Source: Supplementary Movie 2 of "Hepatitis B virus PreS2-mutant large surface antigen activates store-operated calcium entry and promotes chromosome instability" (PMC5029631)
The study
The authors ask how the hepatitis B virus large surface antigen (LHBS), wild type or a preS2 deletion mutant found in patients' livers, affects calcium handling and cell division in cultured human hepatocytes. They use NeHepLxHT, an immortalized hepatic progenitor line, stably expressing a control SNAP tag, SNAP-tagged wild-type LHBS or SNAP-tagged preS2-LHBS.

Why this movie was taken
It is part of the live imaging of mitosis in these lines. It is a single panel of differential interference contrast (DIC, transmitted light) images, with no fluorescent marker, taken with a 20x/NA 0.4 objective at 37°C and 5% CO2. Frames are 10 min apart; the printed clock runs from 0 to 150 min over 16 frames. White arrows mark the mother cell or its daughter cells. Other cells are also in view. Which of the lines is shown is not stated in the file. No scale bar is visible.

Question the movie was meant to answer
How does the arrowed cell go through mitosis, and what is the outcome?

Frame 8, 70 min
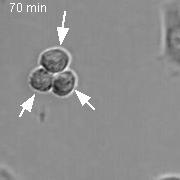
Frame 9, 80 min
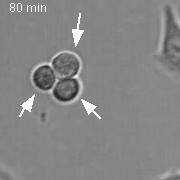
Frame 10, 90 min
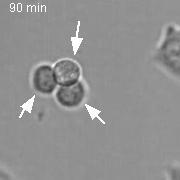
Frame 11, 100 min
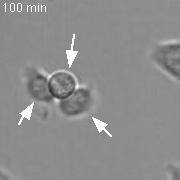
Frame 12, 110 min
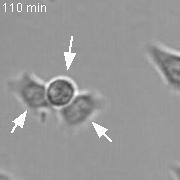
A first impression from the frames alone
One mother cleaves into three daughters at once, and all three stay separate and respread. The frames show a single sphere at 60 min and three lobes with comparably deep clefts meeting at one centre at 70 min. No pair is seen before this, and no boundary is lost through 150 min. The simplest inference is a tripolar spindle with three furrows. In other cells, multipolar divisions often end with daughters re-fusing or a furrow regressing, so three surviving, spread cells is a notable outcome with likely chromosome missegregation. The line is unstated, so LHBS cannot be credited.

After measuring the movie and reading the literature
One liver cell divides into three
One cultured liver cell making a mutant hepatitis B surface protein goes from a single round cell to three roughly equal cells between two frames ten minutes apart, and all three flatten again, as the authors themselves filmed and reported.

What cannot be tested comes first. This film has no marker and one frame every ten minutes, so the order of the furrows, the spindle, the centrosomes and the chromosome shares are not seen, and survival is followed for only 80 min after cleavage. At 70 min the three seams look unequal, which speaks against a strictly simultaneous cut. It is one cell.

Within those limits the first reader saw correctly. An elongated cell rounds up and at 60 min is a single sphere 38.5 pixels wide, with no dent deeper than 0.9 pixel in its bright rim. Ten minutes later it is three lobes of 25, 22 and 21.5 pixels with centres 23 to 25 pixels apart. The cluster's outline is mainly three-fold at 70 and 80 min, whereas the control pair is two-fold in the same measurement. By 80 min the clefts are of similar depth. All three of three lobes flatten, each with one nucleus-like oval, and none fuse by 150 min, although thin processes still meet at the centre.

The only other movie is the bipolar control: one sphere, two daughters, which flatten together. In the three-way case one daughter flattens about 30 min after its sisters. It sits partly over them, so poor contact with the dish is enough to explain this.

A three-way division is the best reading. A second cut in one of two daughters would have to fall, with the first, inside a single interval. That the division rests on extra centrosomes is inference from the paper's fixed cells with multiple gamma-tubulin poles. A polyploid mother is also possible, since many cells of this line carry extra chromosomes. The similar width of the two mothers argues only weakly against it.

None of this is new. The supplement names the movie as multipolar division of a preS2-LHBS cell with three daughters, so the line is stated after all. The text gives about 10% in wild-type LHBS and 26% in mutant cells, and Figure 5E plots about 1% in controls; these counts, not this film, link the division to the viral protein. Figure 5D shows what appears to be a second cell with three spread daughters. Survival after tripolar mitosis is known in MCF10A cells, and near-random chromosome segregation was shown in 2008. The finding is real, central to the paper and already reported, so it scores low.

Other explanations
1. Binary division followed within 10 min by a second cut in one daughter (about 0.08). For: sampling cannot exclude it; seams unequal at 70 min. Against: no furrow at 60 min, so both cuts must fall inside one interval, with a first cut of roughly 2:1; 0 of 2 control daughters cut again; Figure 5D shows an incompletely cleft three-lobed stage. 
2. Tetraploid or binucleate mother as the upstream cause (about 0.2-0.4; compatible with a tripolar division). For: preS2-LHBS cultures contain cells with 71-100 and over 100 chromosomes; polyploid cells often divide multipolarly. Against, weakly: mother as wide as the control mother (38.5 versus 37.5-38.5 px), if magnification is equal, which is not stated. 
3. A lobe without a nucleus, or fragmentation (under 0.03). Against: 3 of 3 lobes respread with a nucleus-like oval. 
4. A neighbour landing on a binary pair (under 0.02). Against: none near at 60 min. 
5. Editing or splice (under 0.01).

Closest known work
Nearest: PMC5029631 (source; opened): the same event, named and counted; nothing is left as new except the uninterpreted late flattening of one daughter in one cell. 
PMC13325660 (opened): spontaneous tripolar mitosis in MCF10A cells, about 1-2%, with 99.4% survival beyond 24 h or to the next mitosis; viable daughters as here, different cells, no viral protein, longer follow-up. 
PMC2289843 (opened): multipolar mitoses in cancer and HEK293 cells, near-random chromosome segregation; shows the missegregation not visible here. 
PMC6721694 (opened): multipolar divisions after heat, often from polyploid cells; supports rival 2. 
PMC6422193 (search abstract only): multipolar division gives daughters of compromised viability.

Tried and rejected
Thresholded outlines: unequal clefts at 70 min, and false clefts in the uncleaved cell at 60 min (8.5 px at threshold 5, 5.0 at 10, 5.8 at 15), so small cleft depths from them are weak; replaced by the rim-shape test. In that test a blob on the cell at 40 min and a one-sided flattening of the control one frame before cleavage (-4.4 px, not seen in the tripolar mother) also register. Halo height as a spreading measure: disturbed by neighbours and by rims of spread cells (top cell still +40 at 150 min), so only supports what is seen by eye. Debris tracking failed when the cell overlapped the search box; judged by eye. Summed lobe volume drifts from 36,211 to 53,338 as lobes flatten, as in the control (42,999 to 53,208), so not used as a conservation test. Watershed of the top lobe failed at 90 min.

